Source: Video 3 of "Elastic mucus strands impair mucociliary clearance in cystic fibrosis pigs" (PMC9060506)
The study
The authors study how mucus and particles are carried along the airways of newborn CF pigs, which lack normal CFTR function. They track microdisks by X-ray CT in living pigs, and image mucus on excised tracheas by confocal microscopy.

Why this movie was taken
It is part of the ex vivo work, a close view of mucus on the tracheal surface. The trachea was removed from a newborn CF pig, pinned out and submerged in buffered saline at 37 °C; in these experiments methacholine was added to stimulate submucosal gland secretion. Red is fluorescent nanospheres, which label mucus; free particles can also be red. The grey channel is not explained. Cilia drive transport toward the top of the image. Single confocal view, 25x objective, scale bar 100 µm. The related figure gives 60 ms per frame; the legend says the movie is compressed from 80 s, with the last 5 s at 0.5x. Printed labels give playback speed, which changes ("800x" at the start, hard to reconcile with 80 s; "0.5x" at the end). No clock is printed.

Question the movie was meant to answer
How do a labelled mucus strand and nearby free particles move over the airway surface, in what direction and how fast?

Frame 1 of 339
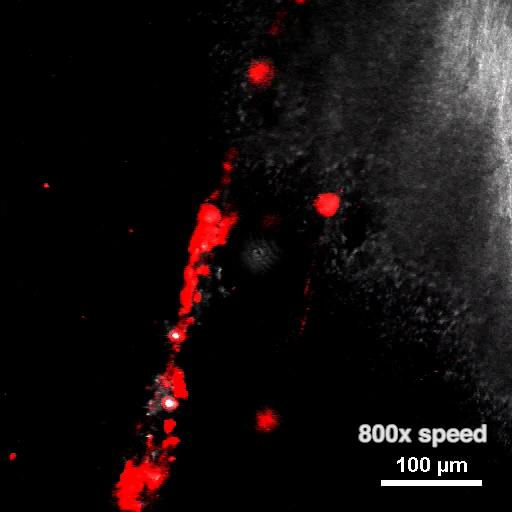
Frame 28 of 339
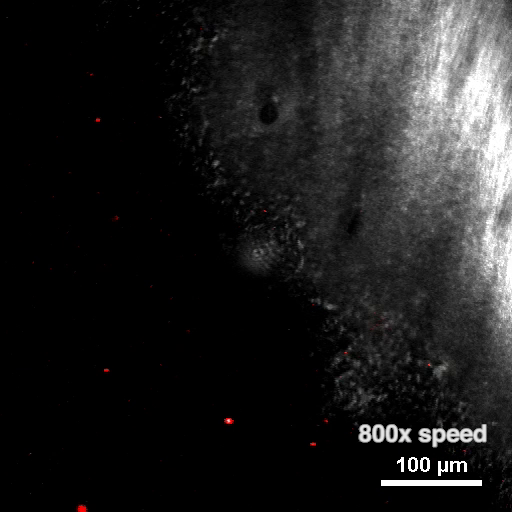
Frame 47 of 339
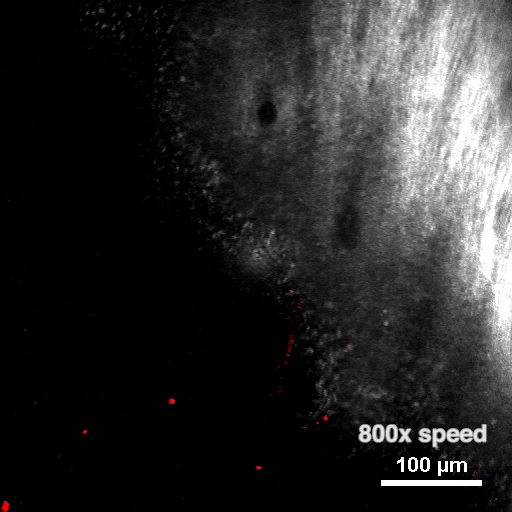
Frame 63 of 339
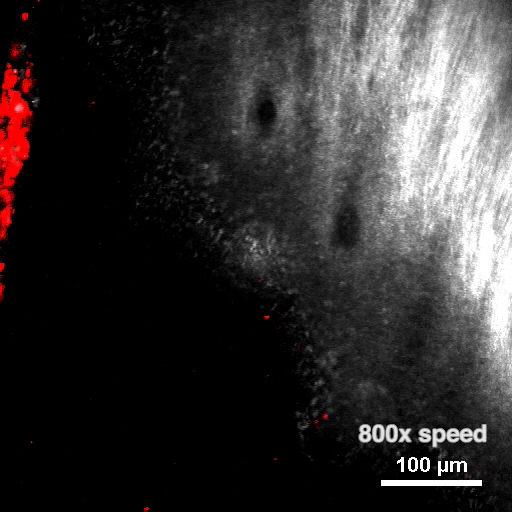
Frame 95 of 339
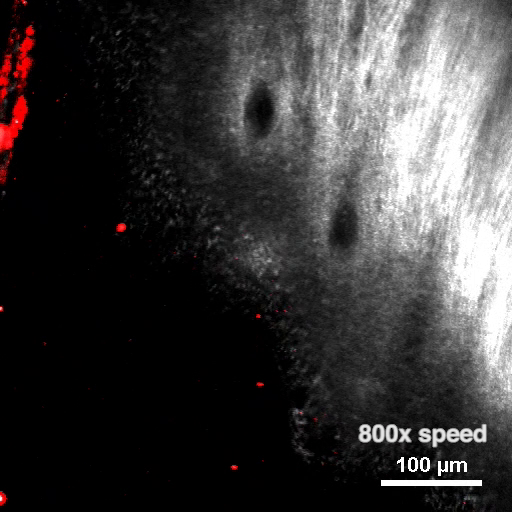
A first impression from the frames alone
The same strand probably recoils twice: an elastic cycle of pull-out and snap-back, not two strands or a one-time release. Seen: the strand in frames 1-10 and in frames 145-261 carries nearly the same sequence of landmarks: dense upstream mass, a grey-patched clump with a saturated spot, a round saturated bead, an elongated clump, a dim stretch, then a round body toward the larynx. Rough spacings also agree: bead to saturated spot about 60-70 µm, bead to clump about 120 µm, clump to next round body about 140-155 µm. The tissue view differs (another focal level), so the opening is not a copy of the ending. Both losses follow the same sequence in the notes: swing toward the epithelium, slip of about 20 µm, then disappearance upstream. In between, strand material re-enters from upstream at about 240 µm/s. Inference: one strand survived a recoil of hundreds of µm with its pattern intact, was drawn out again by cilia over tens of seconds, and recoiled in under a second. That is a loading and release (stick-slip) cycle of roughly 70 s, if 80 s is spread evenly over frames 1-153. It answers the identity question left open in the notes, and makes rupture of the strand itself unlikely as the release step. Only two events are seen, so periodicity is not shown.

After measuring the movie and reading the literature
Same mucus strand probably snaps back twice
In one movie of a CF pig trachea, a mucus strand snapped backward twice about a minute apart, and its pattern of beads suggests that it was the same strand, drawn out again by the cilia in between.

What could not be tested comes first: the strand leaves the field for about 30 fast frames, so no one can follow it from the first loss to its return. Its downstream end and its anchor are also off-field.

CF pigs fail to clear particles partly because elastic gland mucus strands recoil. Movie S3 is presented as an example of one retraction. It contains two abrupt upstream losses. At frames 17-18 a beaded strand that had been sliding toward the epithelium loses nearly all its red area in one half-second step. At frames 149-150 comes the event of Fig. 4A; its replay shows an accelerating slip of 0.84 s and then a jump of about 2 mm/s. Matching fast frames to the replay puts the losses 63-69 s apart, and reads '800x' as 800% (inference).

Is it one strand? Close crops show the same bead, satellites and hooked clump. Template matches exceed other strand stretches in 15 of 15 comparisons (0.71-0.87 against 0.17-0.64) and beat mirror images in 15 of 15, but 2 of 15 rotated controls beat the true match. Only 4 of 7 landmarks fit within 5 px for frame 145 and 1 of 7 for frame 144. Bead-to-spot spacing is somewhat shorter later. A one-dimensional profile had no power. Identity is probable, resting on morphology.

Between the events, material enters moving from upstream at about 150-240 um/s, against about 390 um/s for free particles, then slows and stays near one extension for about 40 s, drifting tens of um each way. The bead was last seen at y=427 and 428 before the two snaps, though about 244 px apart sideways, and the first is sampled only every 0.48 s. Steady loading until release, as the first reader proposed, is not seen.

If it is the same strand, the first release was not rupture of the imaged or upstream part. Loss of a distal attachment remains open at about even odds. Two events in one movie cannot show periodicity, and the other movies cannot test it.

The source paper already reports repeated advance and recoil in vivo and explains it by anchored elastic strands, but could not identify the same microdisks in each recoil. What is left as new is one case in which the recoiling strand can probably be recognised both times. I found no print report in the passages I could open; the 2019 strand paper was not available.

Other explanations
(1) Two different strands with similar decoration, about 17%. For: the weak landmark and rotated-control results above, and no tracking through the gap. Against: hooked clump, satellites and bead repeated in the same order.
(2) Editing or duplicated footage, under 2%. Tissue texture correlates 0.91 across frames 17-18, so that loss is not a splice. The opening correlations are low (0.70-0.75, frames 1-5), which looks like focus or drift but was not proven.
(3) First loss is sideways or out-of-focus movement, about 5%. For: only one intermediate frame. Against: remnants at the lower edge in frame 18.
(4) Release by loss of an off-field distal attachment, about 45% as trigger, compatible with one strand. Untestable here: the downstream end is outside the field, and extra dense material passes during the recoil. The reader's 'rupture unlikely' is therefore supported only for the imaged and upstream part, and only if it is the same strand.

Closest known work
Nearest: PMC9060506 (source, opened): the same recoil ex vivo and repeated advance and recoil in vivo, explained by elastic strands anchored at gland ducts. Left as new: one case in which the recoiling strand can probably be recognised in both recoils.
PMC5596833 (passages opened): gland bundles anchored at several points and slower than surface liquid; no recoil in the passages seen.
PMC10661087 (passages opened): model of strands sticking to goblet-cell threads; no recoil in the passages seen.
PMC13345036 (searched inside): CF strands fail to detach; no repeated recoil among matches.
PMC8620232 (searched inside): no matches for recoil terms.
Fischer 2019 JCI Insight, cited by the source: not found by search, not read.

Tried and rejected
1-D width-profile correlation: no power (test median 0.68, reversed 0.69, control frames 0.69). Blob constellation: modest (15 of 18 above reversed, 3 ties). First 2-D registration script returned nothing, replaced by a check. Frame 140 was listed as a control but shows the same strand part arriving (0.63-0.82), so I excluded it after seeing it. Shift tracking in frames 54-61 gave inconsistent values, so no paid-out length is claimed. My first draft said five of seven landmarks fit; the output gives four.

